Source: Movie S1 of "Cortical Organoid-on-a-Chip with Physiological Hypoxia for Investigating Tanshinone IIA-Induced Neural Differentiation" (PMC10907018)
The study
The authors grow cortical organoids from human induced pluripotent stem cells on a micropillar chip, in low oxygen (5% O2, from day 1) or normal oxygen (21%), and compare their development. They also test a plant compound, tanshinone IIA, on the low-oxygen organoids.

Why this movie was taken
It is the live functional test of the low-oxygen organoids. Organoids were attached to a Matrigel-coated dish for 1 day, loaded with the calcium dye Fluo-4 (brighter when calcium rises) and filmed on a confocal microscope. No tanshinone IIA or stimulus is mentioned for this recording. One panel in false colour; there is no colour key, but presumably dark blue is low signal and red to white is high. Organoid age is unsure: the text says day 50, the figure legend day 30. No clock or scale bar is visible in the frames supplied, and the frame interval is not stated.

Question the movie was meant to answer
Does the calcium signal in the organoid cells change over time, and if so, in which cells and how?

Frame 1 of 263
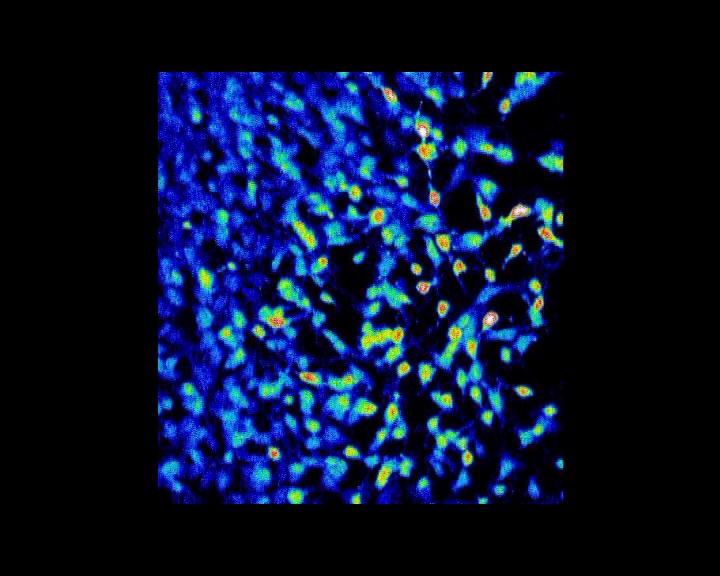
The organoid has settled onto Matrigel as a mixed sheet of stem cell-derived cortical cells, and this recording asks whether they move calcium spontaneously. Cortical organoids of this age generally contain radial glia-like progenitors and young neurons. In such neurons, depolarisation opens voltage-gated channels and calcium enters within a fraction of a second, then is pumped out over seconds; progenitors tend to show slower waves, often from internal stores released through IP3 receptors and passed on by gap junctions or ATP. Fluo-4 reports either as brightening of the cell body.

Here the cells are crowded on one side and thin out on the other into a loose network with cell-free gaps, probably where they have migrated out of the attached tissue. Many cells in this looser zone have small, compact bodies, some with a thin process reaching toward neighbours, which suggests young neurons, though no identity marker is present. Others are broader or elongated, and could be progenitors or glia.

Fluo-4 is strongest in scattered compact cells and weak across most of the crowded region. That may reflect higher calcium, but dye loading, cell thickness and focal depth also set brightness, so one frame cannot say which cells are active. This is the baseline: activity will have to appear as a change within the same cell.

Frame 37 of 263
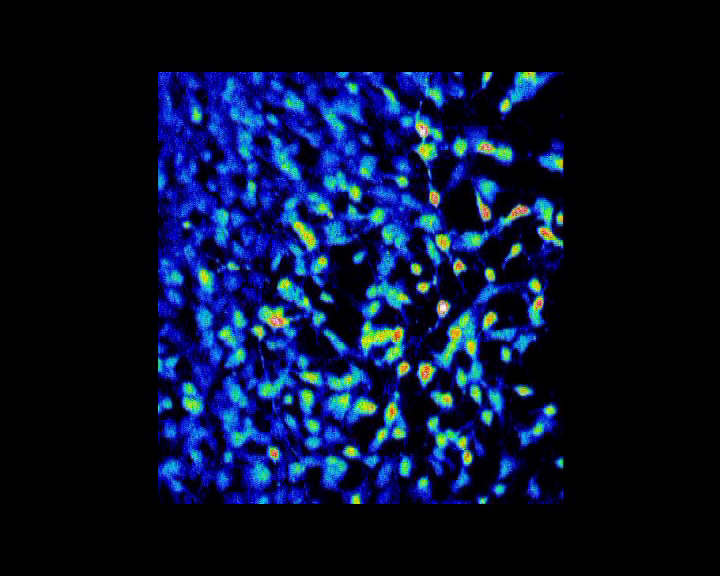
Individual cells are changing calcium independently, so the organoid has spontaneous activity but no shared burst here. Several compact cells, mostly in the looser zone, start high and fade; two cells near the lower edge lose most of their excess by about frame 19. They are probably clearing calcium from rises that began before filming, using membrane pumps and exchangers and uptake into the ER.

Other cells climb meanwhile. The central compact cell rises from about frame 19, is near the top of the scale by frame 29, and its thin trailing process brightens with it. One cell near the upper border rises by about frame 29 and another, below the central cell, from about frame 33. Opposite changes side by side argue against bleaching or a general focus shift as their cause.

A long, thin process crossing the crowded tissue comes on between frames 8 and 12, along most of its length within one recorded image (each is held for three or four frames), and stays visible. It leaves a small compact cell beside the tight border cluster, which probably owns it. With no advancing tip, calcium rose in an existing neurite, and the all-at-once onset fits voltage-gated entry along a young neuron's process better than a travelling store-release wave, though the frame interval is unknown.

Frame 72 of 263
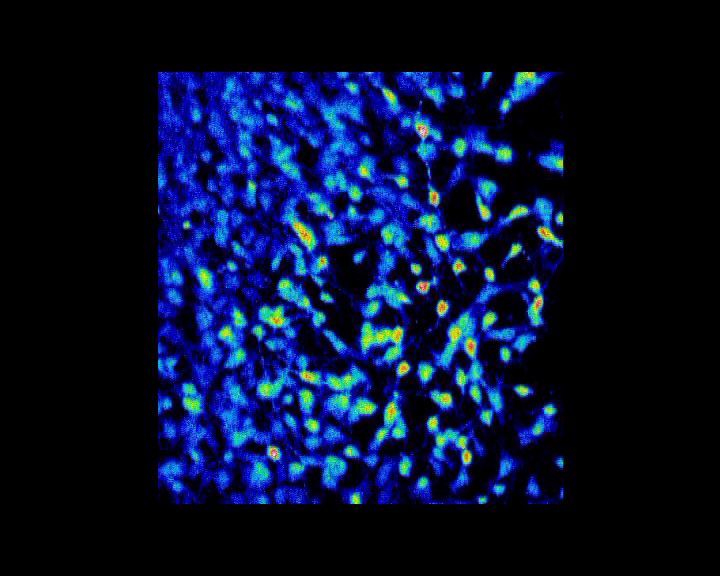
Cells continue to rise and recover on their own schedules, so the activity remains spontaneous without a field-wide burst. In the looser zone, the compact cell below the central one peaks near frames 40–44 and falls to a moderate level by frame 72, and its close neighbour peaks just after it, near frame 51. A relay between the two is possible, but one pair may be coincidence. Several others, including the central cell, decline around frames 44–60 as pumps, exchangers and the ER clear calcium. Meanwhile a compact cell just beside the central one rises by about frame 65, and another at the edge of the crowded tissue brightens by frame 60.

Adjacent cells also diverge: one stays near maximum while the cell touching it fades. No wave spreads, which argues against strong, general gap-junction coupling here.

The long process goes dark by about frames 58–62, then lights again along its length at about frame 65 and is still lit at frame 72. Nearby cells do not change with it, so a focus shift is unlikely. The neurite has reloaded with calcium, as a neuron that fires again would do, while the small cell body at its upper end barely brightens and keeps its lower level.

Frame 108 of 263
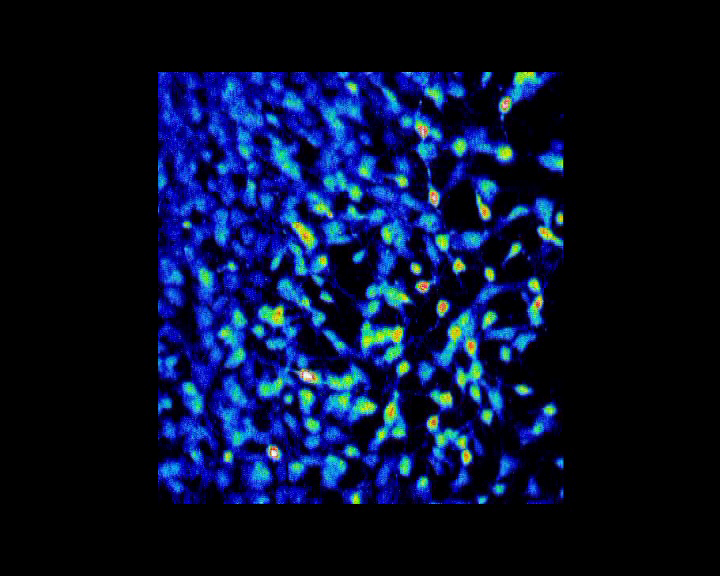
Single cells keep firing calcium transients on independent schedules, and one now shows a whole event: a compact cell in the looser zone brightens from about frame 76, peaks near frames 90–97 and is falling by frame 108. Calcium therefore enters its cytosol and is cleared again while most nearby cells barely change.

The strongest new rise is in an elongated cell bordering the crowded tissue, which climbs steeply from about frame 87 and is near the top of the scale at frame 108. Near the sparse upper edge, a compact cell brightens from about frame 90 and most sharply around frames 97–104, and by frame 108 a thin process below it is visible too. A joint rise in soma and neurite fits a depolarised young neuron with voltage-gated entry, though store release is not excluded. Another compact cell, which had faded earlier, climbs back to its starting level by frame 108, so single cells can fire repeatedly.

The long process in the crowded tissue fades out between about frames 87 and 100, ending its second event. In the tight cluster, the part that was bright early stays low while an adjoining part rises around frames 87–101, possibly two cells active in turn. Still no wave spreads.

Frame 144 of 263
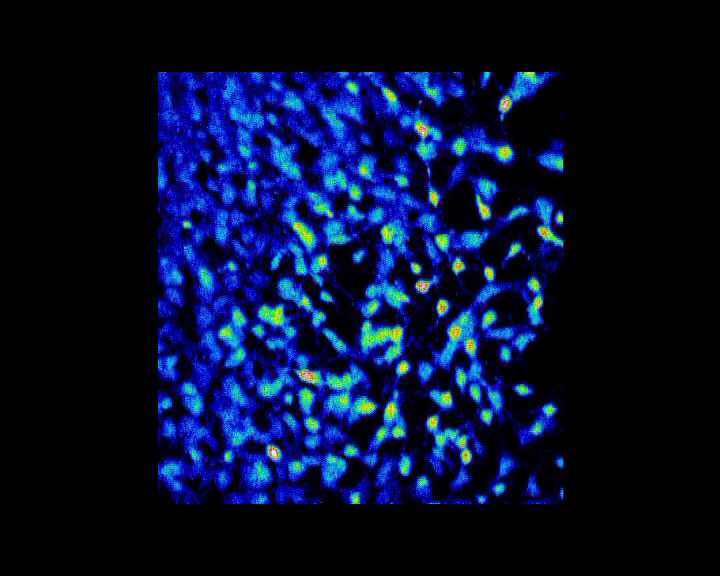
The long process in the crowded tissue fires a third time: it lights along its length at about frame 115, stays lit to about frame 133 and is dark by frame 144, while its neighbours barely change. Its last two onsets, near frames 65 and 115, came about 50 frames apart, close to the gap before them, so one young neuron is probably depolarising repeatedly and admitting calcium along its neurite each time.

Elsewhere this stretch is mostly recovery. The elongated cell bordering the crowded tissue comes down only slightly from its peak. That suggests removal by pumps, exchangers and ER uptake only just outpaces entry, though repeated unresolved firing or Fluo-4 buffering could also stretch the decline. A compact cell at the lower end of a separate, shorter process in the looser zone dims too.

A slender cell near the upper edge brightens from about frame 112, peaks near frame 122 and is still raised at frame 144. Within the crowded tissue, a small cell rises modestly around frames 126–129 and is falling by frame 144, so the dense region also takes part. Such brief local events fit either immature neurons or progenitors releasing stored calcium. A compact cell below the elongated one is near maximum after a slow climb since the first frames, so dye loading alone does not explain it. No wave or shared burst appears.

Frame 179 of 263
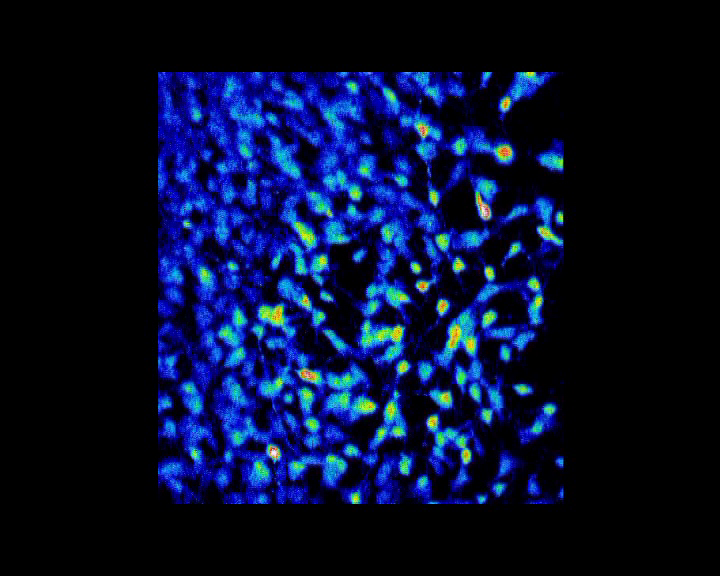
Cells keep raising calcium independently. In the looser zone, a slender cell beside a large gap fires its second event: it jumps around frames 151–158, then creeps to near the top of the scale by frame 179. Its tapered process brightens too, as expected if a depolarised young neuron admits calcium through voltage-gated channels, although store release remains possible. The compact cell above it rises more modestly and levels off around frames 170–176, while the one near the sparse upper edge fades. An elongated cell in the broad clump of the looser zone roughly doubles its signal between about frames 147 and 179, much more slowly, so entry or release in it is probably sustained. Deep in the crowded tissue, a small cell rises from about frame 158, peaks near frame 165 and is almost back by frame 179.

At the border of the crowded tissue, one part of the tight cluster rises from about frame 147, peaks around frames 158–165 and begins to fall, while its adjoining parts change little, so calcium stays local.

At about frame 172 the long process lights for the fourth time, again along its length within one or two images. It leaves the small compact cell just below the cluster and only passes the persistently bright compact cell farther down, so that small cell is the likely owner.

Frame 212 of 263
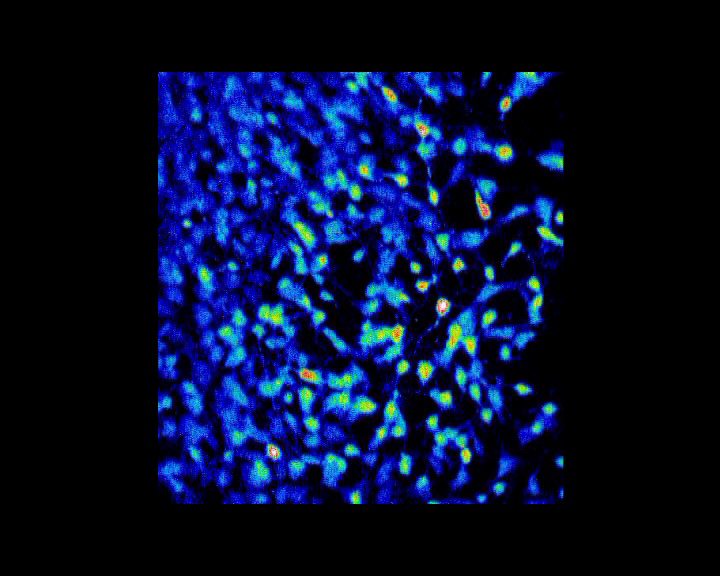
Cells are still raising calcium one by one, and the clearest rise again involves the central compact cell and its neurite. This is its second event: it climbs from about frame 187, is near the top of the scale by frame 194 and stays there, while its trailing process brightens in stretches. Repetition in the same soma and neurite fits a depolarised young neuron with voltage-gated entry. The plateau could be repeated firing that the dye cannot resolve, and the display tops out here, so smaller swings may be hidden. The cell below it follows, rising from about frame 194, as it also followed the central cell's first event. One near the crowded border rises around frame 194 too.

The slender cell beside the gap holds its peak until about frame 201, then starts to fall. Deep in the crowded tissue, one small cell fires again: it brightens at about frame 183, peaks near frame 187 and is back down by frame 194. A cell at the upper edge jumps at about frame 183 too, but decays over some 20 frames, perhaps reflecting a different cell type or calcium source.

The long process goes dark by about frame 190 and lights again at about frame 201, its shortest gap so far. The bright compact cell it passes does not change with it.

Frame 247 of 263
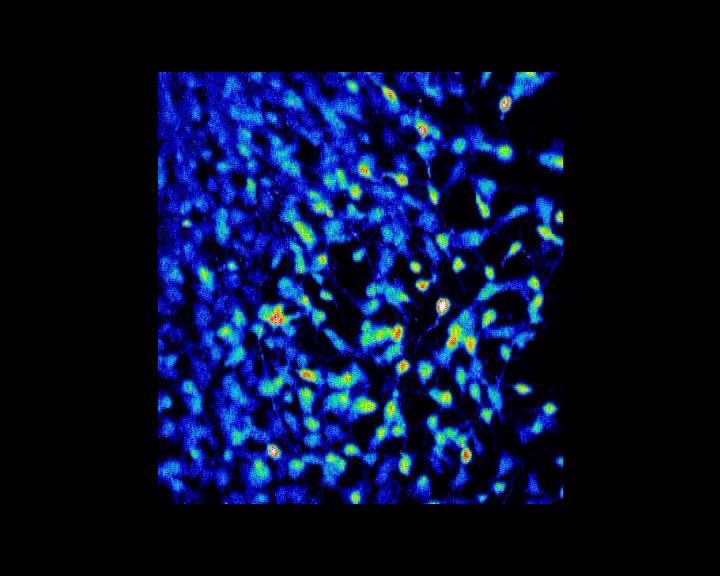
A cell in the tight cluster bordering the crowded tissue fires the clearest transient of this stretch: it jumps around frames 226–233, is near the top of the scale from 233 to 244 and has begun to fall by frame 247. A short process reaching toward a neighbour rises and fades with it. Both were bright together at the start of the recording, so this is probably the same neuron firing again. Joint soma and neurite signals fit a depolarised young neuron with voltage-gated entry, though store release and overlapping cells remain possible.

The long process beneath the cluster was already lit when this cell fired, having come on near frame 201, and stays lit through frame 247. The cluster cell had also been quiet through its earlier onsets, so the small compact cell at its upper end remains the better candidate for its owner.

The slender cell beside the gap falls steadily from about frame 204 to 222, as clearance overtakes entry, while the central cell stays near maximum. Below it, one compact cell peaks around frames 222–229 and falls, and its close neighbour rises at about frame 240. These two peaked in the same order around frames 40–51, so a relay is possible, although the neighbour also rose without it near frame 122. At the upper edge of the crowded tissue, a dim cell fires a full transient between about frames 208 and 240. Most cells barely change, and no shared burst appears.

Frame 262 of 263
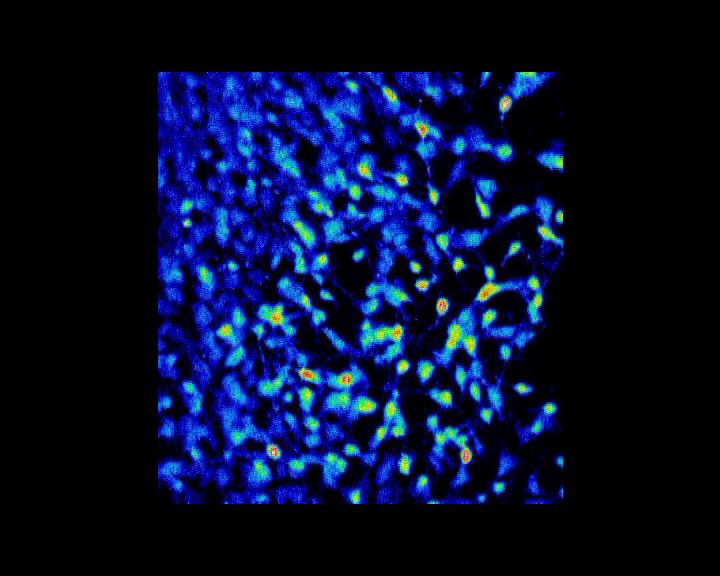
Cells are still raising and clearing calcium on separate schedules as the recording ends. In the looser zone, a cell curving around a gap starts its first strong rise, climbing from about frame 247 to near the top of the scale by frame 262, and its broad process brightens slightly. A cell in the row bordering the crowded tissue and another near the lower edge of the looser zone rise over the same frames. Voltage-gated entry or store release could do this. In the crowded tissue, one small cell lifts out of the background by about frame 259 and another has stayed raised since about frame 244, further instances of local activity there.

The tight cluster is recovering, and its short process fades with it. The long process beneath is almost dark by frame 258, but its upper part is lit again at frame 262 while the cluster keeps falling. The two therefore behave separately, which favours the small compact cell at the top of the process as its owner. The central cell finally leaves its plateau from about frame 255 and its trailing neurite dims, so its brightness was not just dye loading.

Overall, calcium does change, in scattered cells and some neurites, several of them more than once, without a shared burst. Neuronal identity and any effect of low oxygen remain untested here.

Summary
Cells of the attached cortical organoid raise and clear cytosolic calcium spontaneously, on their own schedules, while many neighbours stay steady. Times are frame numbers because the frame interval is unknown; the 263 frames hold 74 distinct images, so times are good to about four frames. Several compact cells fade during frames 1–60, probably as pumps, exchangers and the ER remove calcium. Some cells fire more than once: the central cell is near maximum at 29–44 and again from 194 to about 255, its neurite brightening both times, and a slender cell beside a gap peaks at 19–29 and again at 179–201, then falls by 222. One cell rises from 76, peaks at 90–97 and is falling by 108. An elongated border cell rises steeply from 87 and recovers very slowly. A border cluster cell peaks at 233–244, and a cell curving around a gap rises at 247–262. The most repetitive activity is in a long neurite crossing the crowded tissue, which lights along its length at about frames 12, 65, 115, 172, 201 and, in its upper part, 262, fading between. Voltage-gated entry in young neurons is likely for these neurite signals, but store release remains possible. No shared burst or spreading wave appears.

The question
Yes, calcium signal changes over time. Changes are largely asynchronous: at no point do more than about 12 of 151 measurable cells rise together. They occur in scattered compact or slender cells and in some neurites. The largest swings are in the looser zone and its border, but by relative change about a third of cells are active both there and in the crowded tissue. Rise and recovery within one cell (76–108), opposite courses in neighbours (19–40, 60–72), repeated soma-neurite brightening (22–40 and 190–250) and the recurring neurite are the best evidence. Steady cells dim by only about 14% over the movie, from bleaching or a slow focus change, which cannot produce these events. The movie answers the question partly: it clearly shows change and its location, but not cell identity, absolute calcium, true kinetics or calcium source. Without a normal-oxygen recording, it cannot show an effect of low oxygen.

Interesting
1. The long neurite comes on at least five times, its first four onsets 50–57 frames apart and the next only 29 later, each time along its length within one or two images. It joins a small compact cell below the border cluster and does not follow the cluster or the bright compact cell it passes. One neuron firing repeatedly would explain this. High confidence in the repetition, moderate in the owner, because that cell's body barely brightens. Sparse membrane labelling, z-stacks and tetrodotoxin would test it.

2. Event durations differ greatly: a small cell deep in the crowded tissue is up and down within about 183–194, whereas the central cell stays high for about 60 frames, though display saturation may hide swings. This could reflect different cell types, calcium sources or repeated firing. The difference is clear; its cause is a guess. Timed imaging with channel or IP3-receptor blockers, then staining the same cells, would help.

3. The central cell and the compact cell below it rise in the same order twice (about 19 then 33, and 187 then 194), which could mean local coupling. Low confidence from two events; a longer recording with gap-junction and synaptic blockers would test it.

4. More cells are bright at frame 1 than at 72, and more fall together around frames 44–54 than chance gives. Some lose over half their signal while steady cells lose about 6%, so bleaching is not the main cause. They may be recovering from handling, illumination or an unseen shared event. Low confidence. A longer dark rest, lower laser power and a ratiometric dye would separate these.

